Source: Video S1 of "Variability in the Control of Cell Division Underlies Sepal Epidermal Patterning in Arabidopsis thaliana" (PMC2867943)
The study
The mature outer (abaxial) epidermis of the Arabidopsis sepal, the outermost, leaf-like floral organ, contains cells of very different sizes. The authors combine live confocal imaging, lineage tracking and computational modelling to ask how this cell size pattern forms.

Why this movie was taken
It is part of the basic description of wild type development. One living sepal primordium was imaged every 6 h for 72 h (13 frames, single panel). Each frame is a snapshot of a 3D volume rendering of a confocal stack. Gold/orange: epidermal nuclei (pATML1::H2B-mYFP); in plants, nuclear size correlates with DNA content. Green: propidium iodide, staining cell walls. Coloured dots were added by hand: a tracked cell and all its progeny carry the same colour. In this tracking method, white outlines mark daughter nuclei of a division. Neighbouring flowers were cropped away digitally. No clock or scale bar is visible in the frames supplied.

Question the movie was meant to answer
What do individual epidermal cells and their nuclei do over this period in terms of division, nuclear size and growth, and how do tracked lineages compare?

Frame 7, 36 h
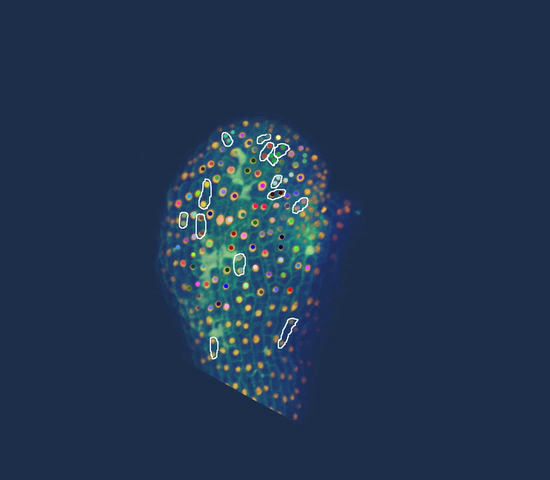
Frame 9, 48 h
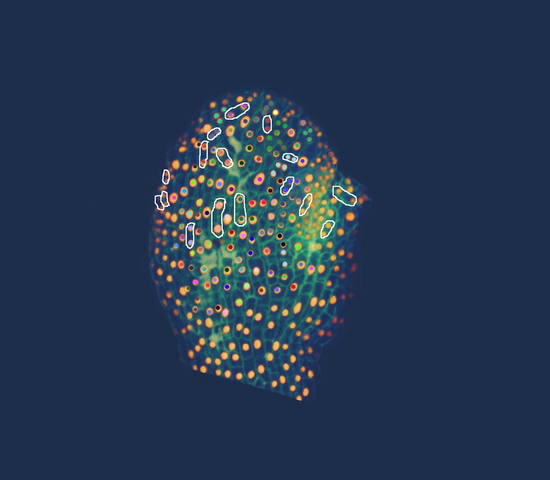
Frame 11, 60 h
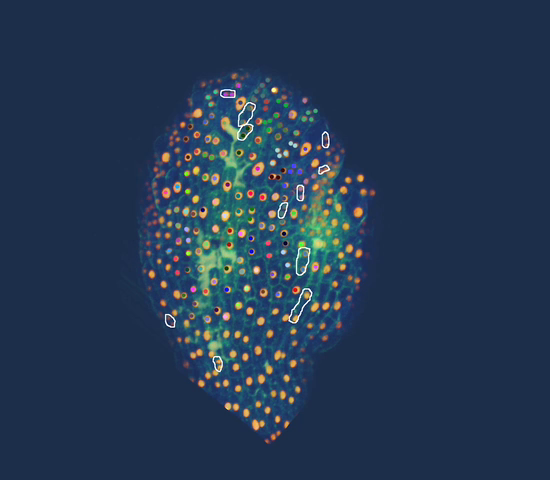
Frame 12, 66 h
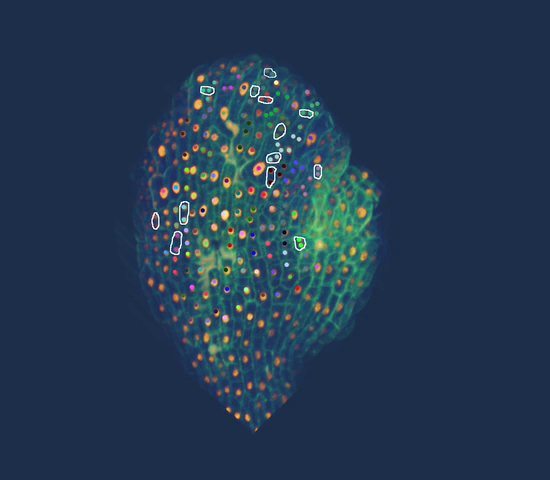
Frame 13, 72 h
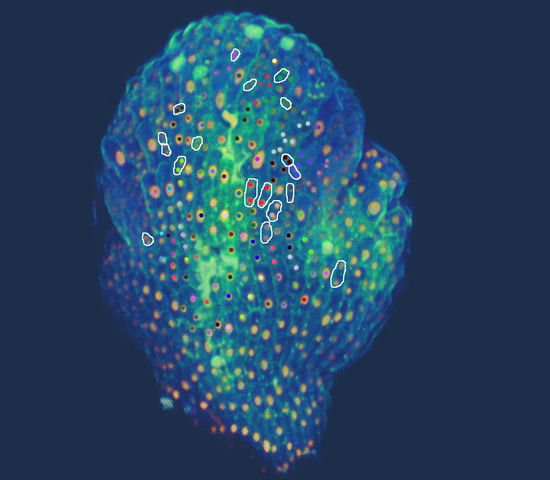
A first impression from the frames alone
Neighbouring lineages differ several-fold in cycle length, and the slow red sisters keep step across a very long cycle. Seen: the red founder is marked dividing by 30 h with daughters side by side. Both daughters stay single until 72 h, when both are outlined as divided in the same 6 h interval. Their cycle therefore lasts about 36-48 h. Over the same period the pale lineage has marked divisions at about 36, 48, 54 and 66 h, so some of its cells cycle much faster. The second red division runs along the sepal axis, at right angles to the first, giving a compact 2x2 group. Inference: the sisters may inherit a shared cycle state or size that keeps them synchronous through a long delay, while the lineage next door runs on another clock. Chance synchrony in one pair is possible.

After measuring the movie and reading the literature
One sister pair divides together after long wait
Two sister cells in a growing sepal waited about 42 hours and then both divided within the same six hours, but unrelated cells beside them divided then too, and in three sepals only 12 of the 32 sister pairs in which both cells divided again did so in the same interval.

First, what goes against the idea. If sisters carried a shared clock, sister pairs that both divide should coincide more than other cells of the same age. In three wild type sepals they do so in 12 of 32 pairs, where shuffling among dividing cells of equal birth time gives 10.9 (P=0.37). That test has little power, but it does not support the claim. In the main movie it is 2 of 8, and of ten pairs with a cycle of 30 h or more, red is the only one in step.

The observation itself is real. Red is one cell until 24 h, two side by side at 30 h, and both are outlined as divided at 72 h, giving 42 h cycles (36-48 h with the sampling). The second divisions run along the sepal, roughly at right angles to the first. The pale family was under-read: it also divides at 12 and 30 h, so its cycles are 18-30 h and the contrast is about twofold, not several-fold.

Red is not alone. In the same last interval an adjacent salmon cell, a periwinkle cell and a faint slate cell divide too. Salmon was born with red, yet its sister never divides again; periwinkle took 54 h. Nearest unrelated cells of equal age coincide in 26% of comparisons and fall within 6 h in 59%, against 38% and 62% for sisters. Long in-step pairs recur in S3 (4 of 16 pairs with a long cycle) but not in S2 (0 of 6).

What is left is small. If cells that never divide again are included, sister coincidence exceeds expectation (12 against 6.4, P=0.014; nearby swaps P=0.010-0.023; uncertain tracks removed 11 of 21, P=0.006). With one pair per lineage it is 8 of 22 (P=0.089), and only S3 departs when movies are taken singly. This fits sisters resembling each other in whether they divide again, more than in when. The tables are hand-read and unblinded. The mechanism (inherited state, birth size, G2 hold) is untested.

The paper covers the main point: it calls cycles unequal and asynchronous, plots their distribution past 48 h (Fig 3I), shows sisters in and out of step (Fig S1), draws the idea in Fig 8F, and calls both planes common. I found no sister-timing test there. Strong sister correlation is known in cultured cells.

Verdict: the pair is real and ordinary; the inherited-clock reading is not supported.

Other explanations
1. Weak sister-specific synchrony in timing, from equal birth size or inherited regulators (about 12%). For: the all-fates shuffles above. Against: dividing-only shuffle P=0.37; one pair per lineage 8/22, P=0.089 (0.45 dividing-only); by movie only S3 departs (P=0.015; S1 0.49, S2 0.22), and not in the dividing-only shuffle (0.26).
2. Strong inherited lineage clock, as the reader proposed (about 3%). Against: S1 2/8; pale itself 30/36, brick 36/54, slate 54/72; only 1/10 long-cycle pairs in S1 coincides.
3. Local or whole-sepal bursts of division: plausible and part of the best explanation. S1 has one outline at 24 h and ten at 30 h by eye. Equal-birth shuffling keeps these bursts in time; nearby swaps partly keep place.
4. Chance in this one pair: cannot be excluded (n=1).
5. Tracking error (under 3%): contiguous distinct colour, new nuclei at 72 h, documented dot duplication.

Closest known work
PMC2867943 (source, passages and figures opened): nearest; same movies, broad asynchronous cycle times and both planes. Left as new: only the sister counts (12 of 32) and their weak, unresolved excess.
PMC6303304 (opened at keywords): leukaemia cells, sister cycle durations r=0.85 against 0.25 for random pairs; same kind of effect, different organism and much stronger.
PMC5333958 (opened at keywords): sepal model with a cell cycle timer reset with little noise; no sister-timing measurement in the returned passages.
PMC12599956 (opened at keywords): notes inheritance from mother cells may bias giant cell fate; models sisters with equal concentrations; not division timing.
PMC10016323, PMC10680605: cycle length or lineage counts; no sister timing in returned passages. PMC9481972: no match.

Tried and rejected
Automatic outline detection failed its positive control (7 found in S1, none elsewhere though many are visible) and was dropped; tables were read by eye, unblinded and incomplete at tip and margin. Nuclear area as a G2/4C proxy found nothing but has failed segmentations. My first shuffles suggested sister synchrony; they mixed 'whether' with 'when', and the dividing-only test in a check does not support timing. Not possible here: 1-2 h imaging, G2 reporter, cousin correlations, blind rescoring. Not done: lgo-1 scoring, birth-size measurement.

